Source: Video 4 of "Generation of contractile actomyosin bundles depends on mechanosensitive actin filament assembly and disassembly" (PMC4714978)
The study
The authors film actin bundles called stress fibers in cultured human osteosarcoma (U2OS) cells and ask how the different kinds form and how they respond to mechanical tension. They distinguish dorsal stress fibers (attached to a focal adhesion at one end, without myosin II), transverse arcs (curved, contractile, containing myosin II) and ventral stress fibers (contractile, attached to a focal adhesion at both ends).

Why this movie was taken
It shows a cell transfected 24 h earlier with Rif-TN, a dominant-inactive form of the GTPase Rif, used to interfere with contractile arcs on the basis of earlier work. A separate movie (Video 3) shows a control cell with GFP-actin only. GFP-actin, shown in green-cyan, reports actin; there is no separate marker for adhesions or myosin. Single panel, live imaging, one frame every 15 s, 214 frames, 53.5 min in total. No clock or scale bar is visible in the first and last frames.

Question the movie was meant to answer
How do the actin bundles, in particular the dorsal stress fibers, behave over time in a cell expressing Rif-TN?

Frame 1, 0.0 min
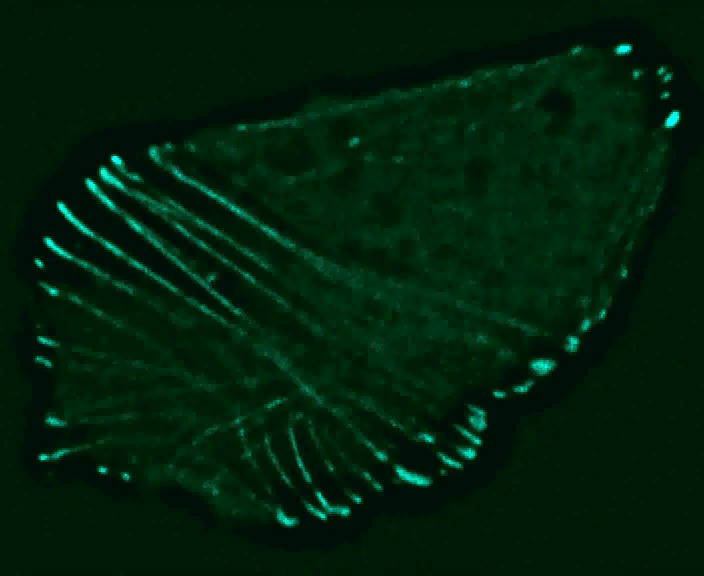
This U2OS cell anchors its actin bundles at focal adhesions, where integrins couple actin to the substrate. Work in these cells shows dorsal stress fibers elongating from adhesions through formin-driven polymerization. They lack myosin II, so they do not contract themselves; the transverse arcs they connect to do. Arcs flow inward, pull on the dorsal fibers and load the adhesions, and the fused network can mature into ventral fibers anchored at both ends. Rif-TN is meant to weaken the arcs, so the movie asks what dorsal fibers do when that pull is reduced.

After 24 h of Rif-TN, the cell still builds long bundles. GFP-actin is densest at their outer tips along the edge, probably at adhesions, and fades inward, as expected of fibers rooted at one end. Several run deep into the cell, and a few nearly reach the opposite margin, so some could be ventral fibers; without myosin or adhesion markers, this stays open. Shorter, curved fibers fan from the lower margin toward an oblique bundle that may be a residual arc. I see no extensive set of arcs parallel to the edge, consistent with impaired arc assembly, but one frame of one cell cannot establish that Rif-TN caused it.

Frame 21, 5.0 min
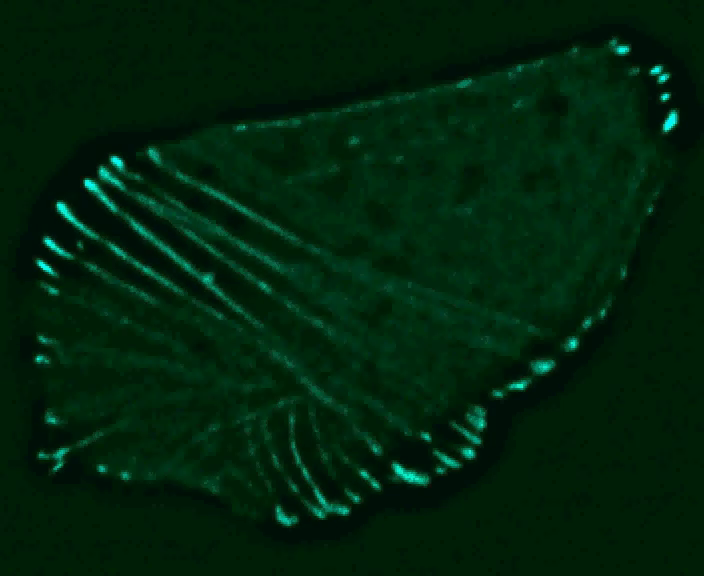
The cell keeps its main dorsal-type fibers anchored while their actin moves slowly inward, as expected if new filaments enter at the adhesions. The outer tips hold position, but brighter stretches along several shafts shift away from them over these five minutes. The uppermost long fiber is an exception, with hardly any movement along its length.

A small actin knot stays almost in place. It starts as a separate spot just beside one shaft, and the shaft comes to lie against it, so the knot is probably held by the substrate and says little about flow in the bundle.

Two sites remodel. Between neighbouring anchors, a compact, already dense actin spot grows inward to about twice its length, probably actin assembling at a growing adhesion. At the lower corner, a second spot appears beside an existing anchor around 1.8 min and joins it as a fork, while the attached fiber becomes clearer inward.

The oblique bundle I called a possible residual arc dims without sweeping inward, suggesting partial disassembly or drift out of focus. The nearby thin margin retracts slightly, yet the curved fibers beside it persist.

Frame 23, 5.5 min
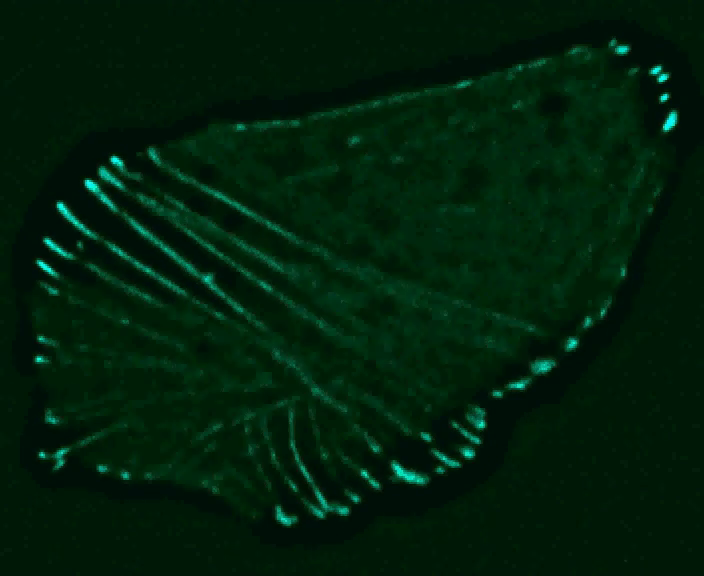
The cell's adhesion-anchored fibers show no clear remodelling over these 30 seconds. Their outer tips, the forked anchor at the lower corner and the actin knot all hold position. Dorsal fibers in U2OS cells typically elongate by only a fraction of a micrometre per minute, so stillness over this interval says little about whether formin-driven assembly has stopped.

Many inner fibers look crisper as the diffuse cytoplasmic GFP-actin dims, which fits the focus settling nearer the base of the cell better than sudden polymerization along their whole lengths. The oblique bundle also becomes clearer again, with the curved fibers still meeting it. That weakens my earlier suggestion of partial disassembly: its dimming was probably at least partly a focus effect. It still does not sweep inward, though 30 seconds is too short to rule out slow arc flow.

At the upper margin, near the cluster of distal adhesions, a small actin-outlined loop appears by 5.5 min, possibly a local ruffle or protrusion; one frame cannot settle which.

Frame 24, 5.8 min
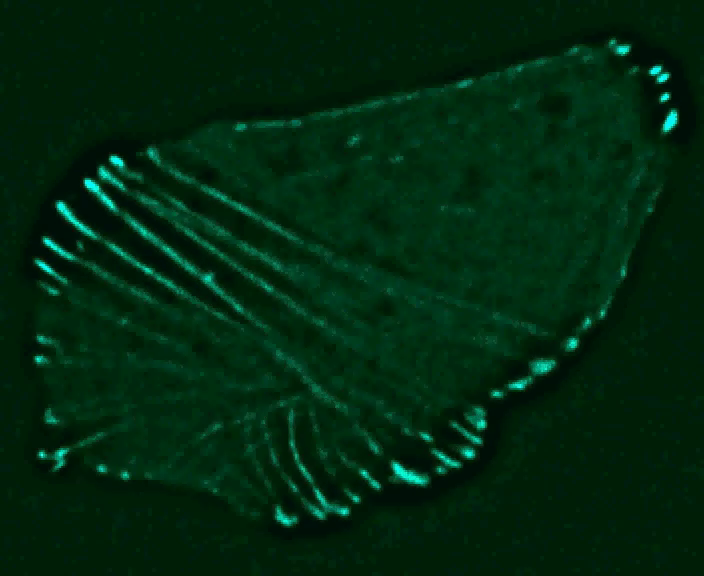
The actin network holds essentially still over these 15 seconds. The dorsal-type fibers keep their outer tips, and the actin knot stays at the same distance from its fiber's anchor, as does a small isolated actin spot between two neighbouring fibers. I see no new anchor, and the slow inward movement of shaft actin noted earlier would be too small to detect in one frame interval.

One fiber in this group looks more continuous along its inner part. The diffuse signal also rises across the cell and slightly outside it, so this is more likely an imaging or focus change than actin filling gaps in the bundle. The oblique bundle and the curved fibers meeting it stay in place.

The loop I noted at the upper margin loses contrast against the brighter background, but the two actin spots that bound it are still there. It is therefore a real edge structure, perhaps a small ruffle, though it does not push the margin outward.

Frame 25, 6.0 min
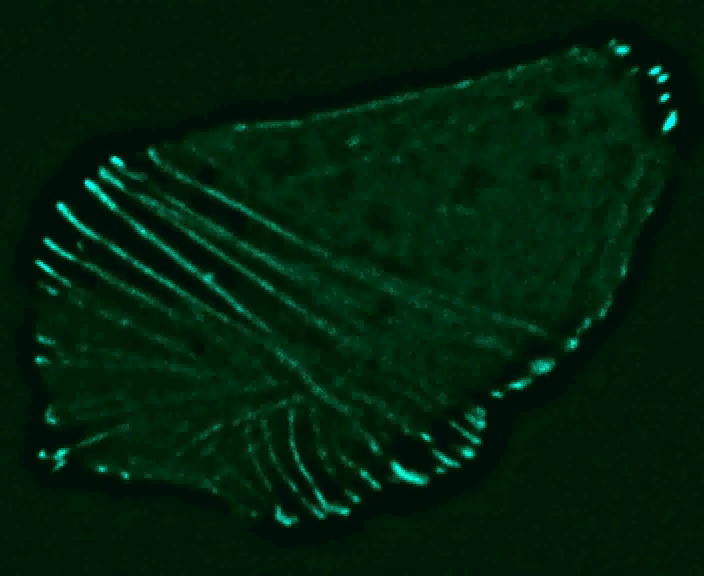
The dorsal-type fibers again hold still over these 15 seconds. Their outer tips, the actin knot and the isolated spot beside a neighbouring fiber keep their positions, so I see neither sliding nor anchor turnover, though slow elongation could still escape detection in one interval.

In several fibers, a dense outer segment gives way to a thinner or dimmer stretch before the bundle continues inward. The dense part is probably actin packed over the focal adhesion, where new filaments are thought to be added, and the inner part is the fiber shaft. That junction does not move either, so the dense segments are not visibly lengthening.

A few shafts can be followed slightly farther inward, but the diffuse GFP-actin has dimmed again at the same time. This supports reading the previous frame's brighter background as a passing imaging or focus change, and the apparent extension as better contrast. The oblique bundle and its curved fibers also stay put, with no visible arc flow.

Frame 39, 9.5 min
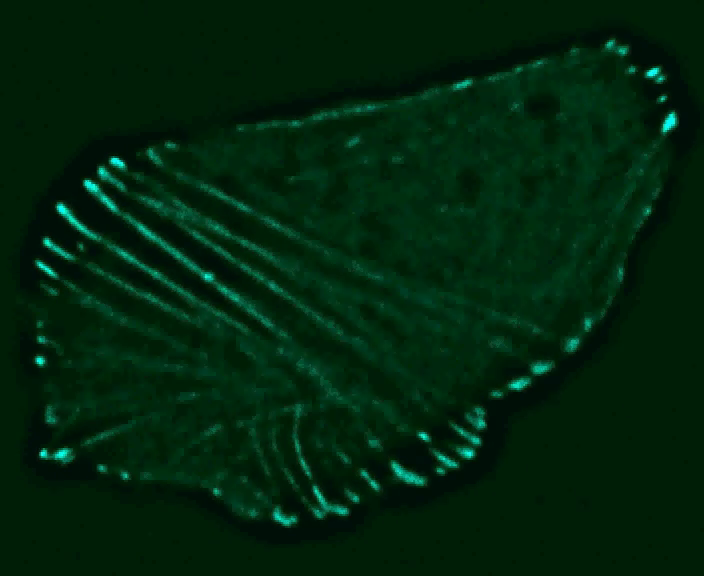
The cell keeps its long fibers' outer tips in place while actin travels inward along several shafts. In the strongly rooted fiber next to the knot's, bright stretches move away from the anchor by about a third of its dense tip's length over these nine minutes. This fits filament assembly at the adhesion combined with a weak inward pull. Flow is uneven: near the knot it is slow, and the knot becomes more compact as the shaft comes to run through it, as if the bundle were clamped there.

The uppermost long fiber does not share this movement. Its outer half has faded to roughly half its early contrast and its anchor shrinks, while a small actin spot beside it, faint earlier, grows by 9.0 min. Actin may be shifting from a failing adhesion to a neighbouring one. The lower-corner fork has merged into one elongated patch. Next to the curved fibers, the thin margin now bulges slightly outward, partly reversing its earlier retraction.

A faint bundle also runs just inside the distal margin, nearly parallel to it. It could be a weak arc or a ventral-like fiber. The oblique bundle shows no clear arc-like inward flow.

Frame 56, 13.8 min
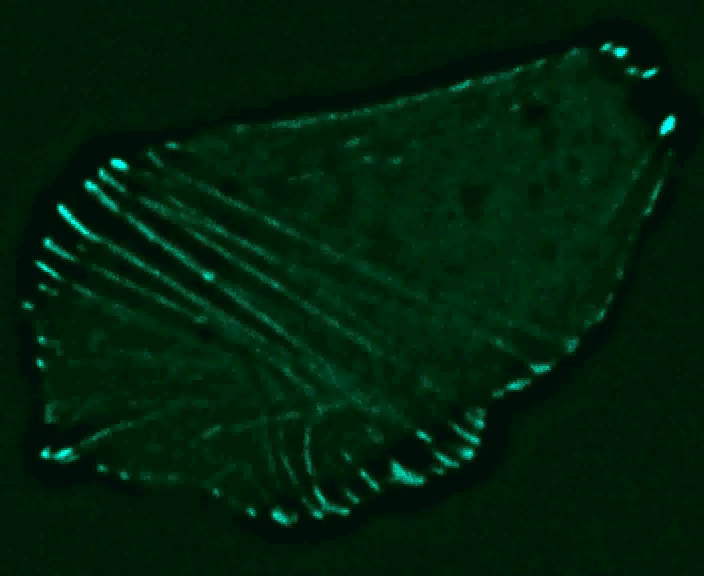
The cell's long dorsal-type fibers stay anchored at their tips while shaft actin keeps moving inward. In the fiber next to the knot's, the bright stretches have now shifted by more than half the length of its dense tip since the start, and the actin inward of the knot moves too. The knot itself stays still between moving actin, so it probably marks a contact with the substrate and cannot be used to argue that its fiber is static. The uppermost fiber keeps losing actin from its outer half, more as disassembly than as sliding.

The short curved fibers keep their outer ends at the lower margin while their inner ends shift progressively along the oblique bundle, toward where the long fibers converge. The far end of the bundle barely moves, so sideways pulling through this junction is more likely than whole-cell drift. Some local contractile tension probably remains despite Rif-TN.

Adhesion sites also turn over at the edge. In the distal cluster, one small actin spot disappears by about 11 min and the membrane between the remaining anchors hollows inward, as expected if a lost attachment no longer resists edge tension. At the opposite margin, a new spot, probably a nascent adhesion, appears by 11.6 min just ahead of older ones and persists. The bulge beside the curved fibers has withdrawn again.

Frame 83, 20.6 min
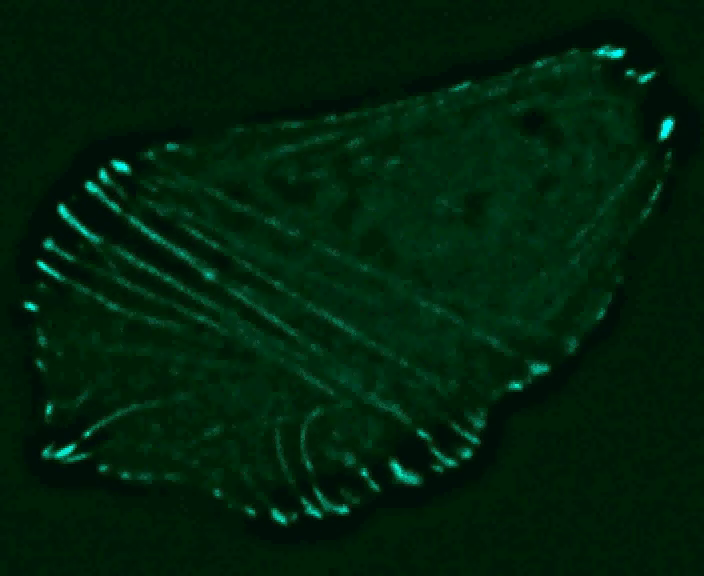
The cell's long fibers now extend more clearly to the opposite margin, but the uppermost one has changed its footing. Its inner half can be followed almost to an actin patch on the far edge, while its outer half and old anchor have faded to a small fraction of their early strength. It is thus losing one end as the other becomes clearer, which is not simple maturation into a doubly anchored ventral fiber. The fibers beside the knot's nearly meet the short bundles at the far margin; elongation, end-to-end joining or focus could explain this. In the fiber between the knot's and the uppermost one, the inward movement of actin stops late in this interval.

The oblique bundle fades unevenly, remaining traceable at 17.1 min but largely lost by 20.6 min. The curved fibers it met persist and stay hooked toward the long fibers. The fiber from the lower corner, nearly straight until about 16 min, is now bowed and its outer shaft is brightening, probably because tension along it fell as new actin entered; a side connection could also pull on it.

By about 19.6 min, thin bundles also appear just inside the upper margin, probably through new assembly or splitting of the edge bundle.

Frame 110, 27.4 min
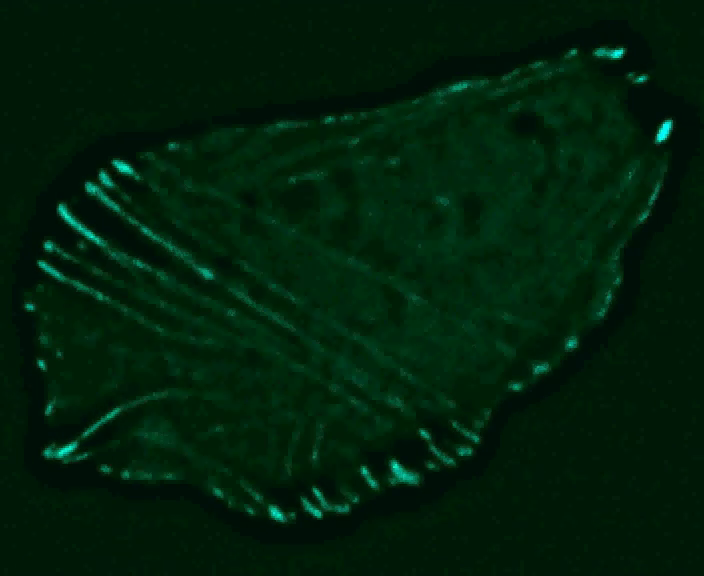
The cell builds out its lower-corner fiber. The fiber stays bowed, but its dense part extends progressively inward from about 22 min, making a nearly continuous bright shaft from the anchor by 27.4 min. Actin assembly at the adhesion fits best, and growth against weak tension would also keep it bowed. The long fiber nearest this corner starts to extend a dense shaft inward as well.

Another long fiber, between the knot's and the fading uppermost one, does the opposite: its bright stretches now move back toward its outer anchor. Since this fiber nearly reached bundles at the far margin, actin may now be entering from that end, or the fiber may be shortening toward its outer anchor. The knot stays still, as expected of a substrate contact.

The uppermost span dims further along its inner part from about 23 min as the actin patch at its far end shrinks. Its outer half was already nearly gone, so it is probably disassembling from both ends.

The hooked inner end of the curved fibers disappears, leaving short shafts separated from the outer anchors by dim gaps. With the oblique bundle already lost, these fibers probably lack a stable partner to pull on.

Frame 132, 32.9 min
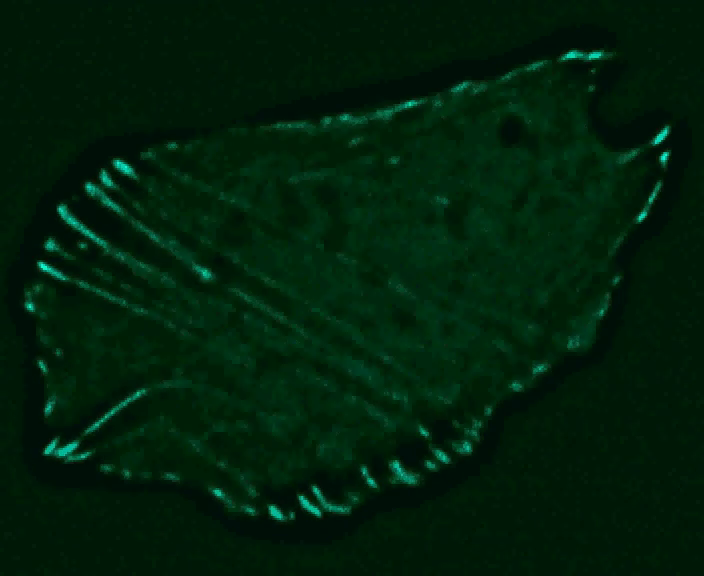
The cell is losing its hold at the distal end, where the edge between two adhesions retracts into a deep notch. The small actin spot between them fades by about 29 min, and the membrane then hollows slowly before withdrawing faster after 31 min. This repeats the earlier spot loss there and strengthens that reading: without intermediate attachment, membrane and cortical tension pull the free edge inward. Residual actomyosin pull may contribute, so Rif-TN need not abolish all contractility.

The flanking anchors change too. The lower one thins, a second actin spot appears beside it, and a short bundle trails inward along the notch, probably as load is redistributed. The upper one loses its outermost actin by 32.9 min while actin extends farther back along the edge, suggesting sliding or partial turnover.

At the opposite side, dorsal-type growth continues undisturbed. The dense shafts of the corner fiber and of the nearest long fiber both extend farther inward from stationary tips. A faint curved bundle also links the corner anchors to the lower margin, perhaps a weak arc or peripheral fiber. The detached curved shafts fade from view, consistent with disassembly of unsupported fibers, though focus could contribute.

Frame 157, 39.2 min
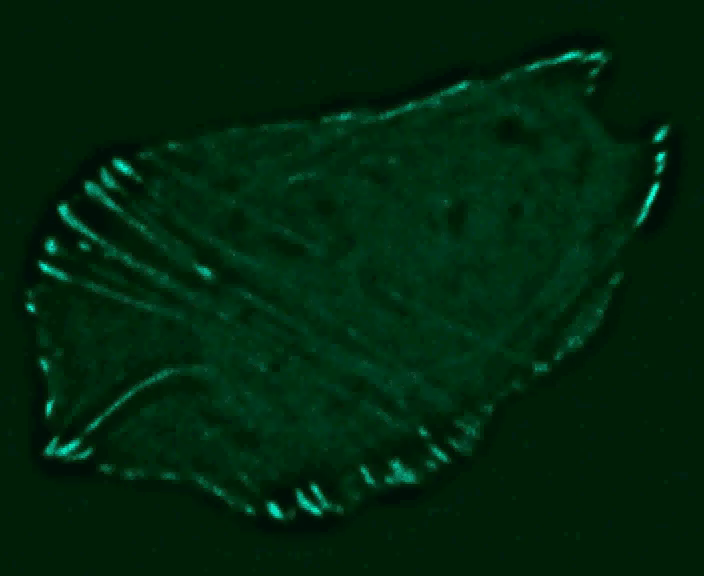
The fiber rooted at the lower corner keeps lengthening inward from a fixed anchor. Its dense segment advances at a nearly constant pace and the bend travels away from the adhesion, while the faint inner end shifts sideways toward the long fibers. This favours new actin entering at the adhesion and displacing older bundle inward, as in formin-driven dorsal fiber growth, over simple thickening; a sideways pull on the inner end could also move the bend. Its persistent bow is consistent with growth under little tension. Shaft actin in the fiber next to the knot's also still moves slowly inward, whereas the knot stays fixed, probably on the substrate.

At the distal end, retraction stops and the notch becomes slightly shallower. The short bundle along it fades while actin just below thickens into a dense, elongated edge segment, perhaps because adhesions there now carry more load. By 39.2 min faint bundles run inside the adjacent margin, nearly parallel to it. A similar bundle lay there from about 9 min until it dimmed near 30 min, so these may be a returning or refocused population as much as new arc-like or ventral-like fibers.

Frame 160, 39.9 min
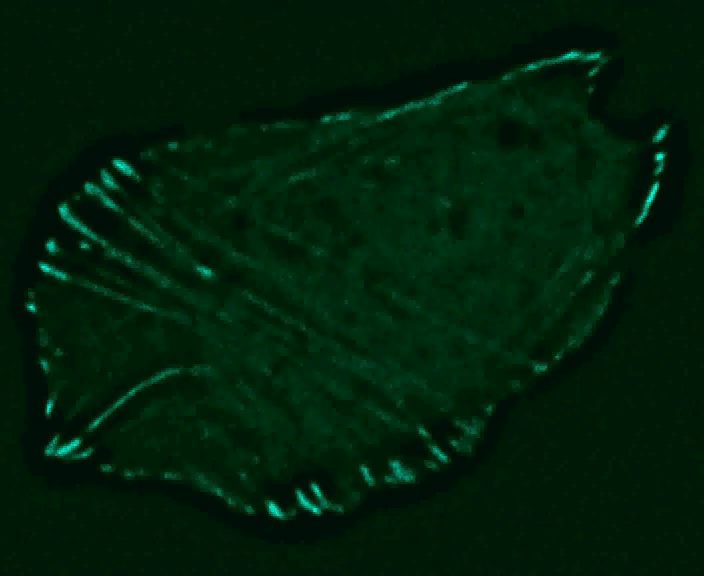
The cell keeps its anchors and long fibers in place over these 45 seconds. The actin knot stays put, the corner fiber keeps its bow with no measurable lengthening, and the distal notch neither deepens nor refills. At the slow growth seen earlier, continued assembly in the corner fiber would be hard to detect in so short a time.

The bundles inside the distal margin are now more distinct, and from 39.7 min one ends in a brighter spot just inside the edge. Because they persist as the diffuse GFP-actin dims, they are probably real bundles and not an effect of the raised background I noted before. Their sharpening may largely reflect focus nearer the cell base, but the spot could also be actin gathering at a new adhesion. They show no clear inward sweep, so I still cannot tell arcs from edge-anchored, ventral-like fibers without a myosin or adhesion marker.

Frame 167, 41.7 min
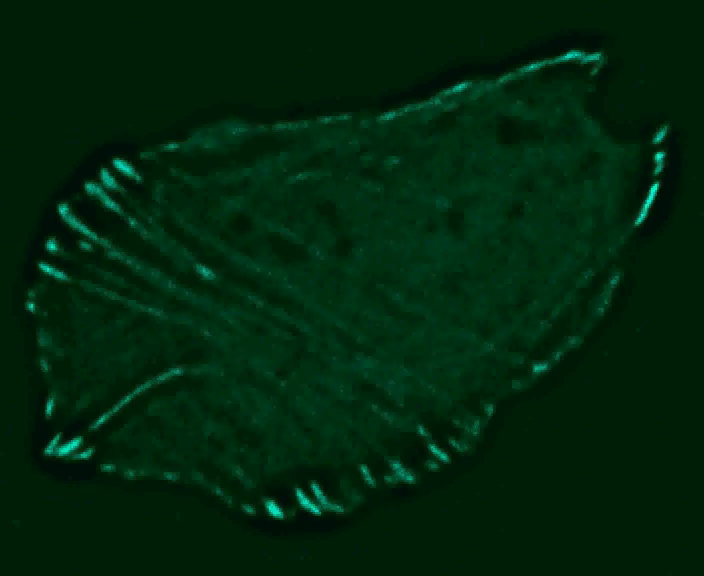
The cell pushes out a small lobe along its upper margin, just beyond the uppermost anchors. The edge there is still smooth at 40.4 min, begins to lift by about 40.7 min and bulges clearly from 41.2 min. Diffuse GFP-actin fills the lobe without a distinct bundle, so branched-actin protrusion or a small ruffle is more likely than dorsal fiber growth; a bleb refilling with actin is less likely but possible. It lasts over several frames, so it is not an imaging flicker.

The dorsal-type fibers take no visible part. Their outer tips and the actin knot stay in place. The corner fiber keeps its bow, and a small gap begins to open between its dense shaft and the corner anchors. The protrusion is therefore local to the edge.

At the distal margin, the inner bundles remain traceable, but the brighter spot at the end of one fades. This weakens my suggestion that actin was gathering at a new adhesion, although focus could contribute. The notch stays open without deepening clearly.

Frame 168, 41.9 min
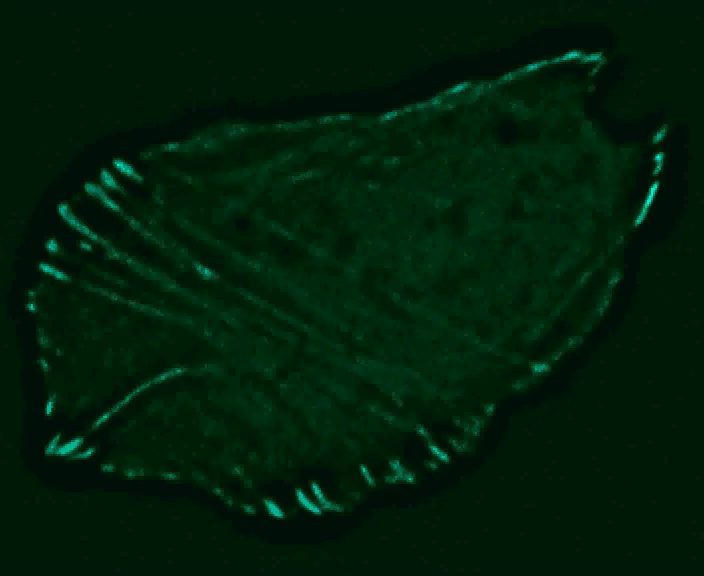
The cell's adhesion-anchored network does not visibly remodel over these 15 seconds. The long fibers' outer tips, the actin knot, the bowed corner fiber and the notch all hold position, though slow growth would escape detection in one interval.

As the diffuse GFP-actin dims, two connections become easier to follow, more likely through contrast or focus than sudden assembly. One bundle inside the distal margin can now be traced almost to the dense edge segment below the notch. If they join, the bundle is probably anchored there, which would favour a ventral-like fiber over a free arc, but its other end and its myosin content remain unknown. A thin fiber crossing the cell interior also appears to reach the actin spot on the lower distal margin, so some trans-cell connection may persist, and the weakening I described at 27.4 min may have been partly a focus effect.

The lobe on the upper margin holds less diffuse actin but has not clearly retracted.

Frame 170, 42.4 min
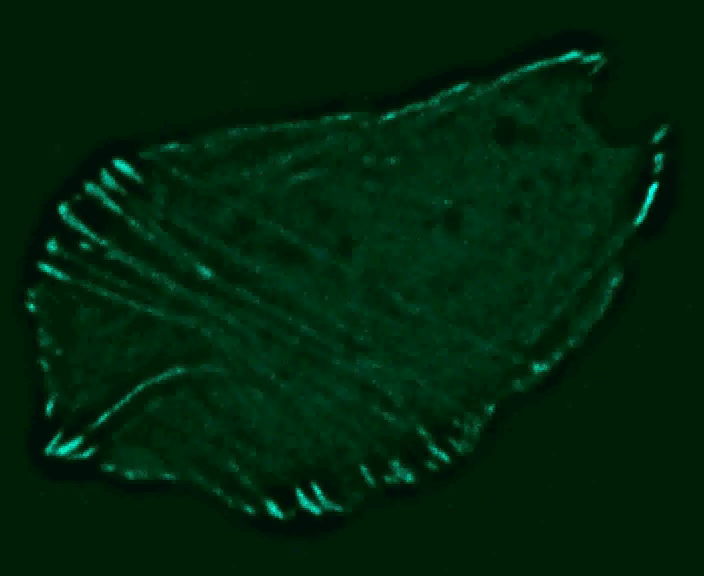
The cell draws back the small lobe on its upper margin while its anchored fibers hold still. The bulge flattens over these 30 seconds, leaving a nearly straight actin-lined edge, so the protrusion lasted only about a minute or so. That suits a transient ruffle or weakly attached protrusion better than a stable advance, and no new adhesion-like spot remains there. Just beside the lower-corner anchor, diffuse GFP-actin gathers inside the margin from 42.2 min, perhaps another small ruffle.

The long fibers' outer tips, the actin knot and the notch stay in place. The corner fiber keeps its bow; its faint inner end is traceable slightly farther toward the long fibers, but with diffuse signal rising too, this need not be growth.

The bundle inside the distal margin still leads toward the dense edge segment, modestly supporting anchorage there. The thin trans-cell fiber is harder to follow again, so its connection to the far margin remains unproven.

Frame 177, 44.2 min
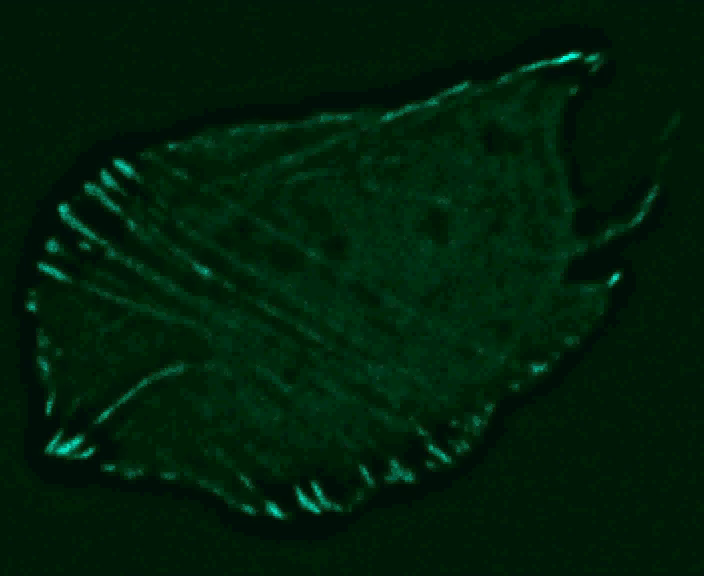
The cell loses its remaining hold on the distal margin, and the edge there recoils. The sequence fits stepwise adhesion failure: the two small actin spots beside the notch fade and are left outside the deepening edge by about 43.2 min, so load probably shifts onto the dense segment below. That segment narrows at its inner end around 44.0 min. Within the next 15 seconds the margin snaps back, leaving a concave edge lined by faint actin and a second notch below.

The dense segment dims and becomes a thin, bent strand whose outer end stays put, so the substrate contact probably persists while the cell body pulls away, leaving a retraction fiber. The inner bundle leading to this segment is no longer traceable, which supports its having been anchored there. Such fast recoil shows that tension, from membrane, cortex or residual actomyosin, persists despite Rif-TN.

The dorsal-type fibers' outer tips, the actin knot and the bowed corner fiber stay in place, so the recoil remains local.

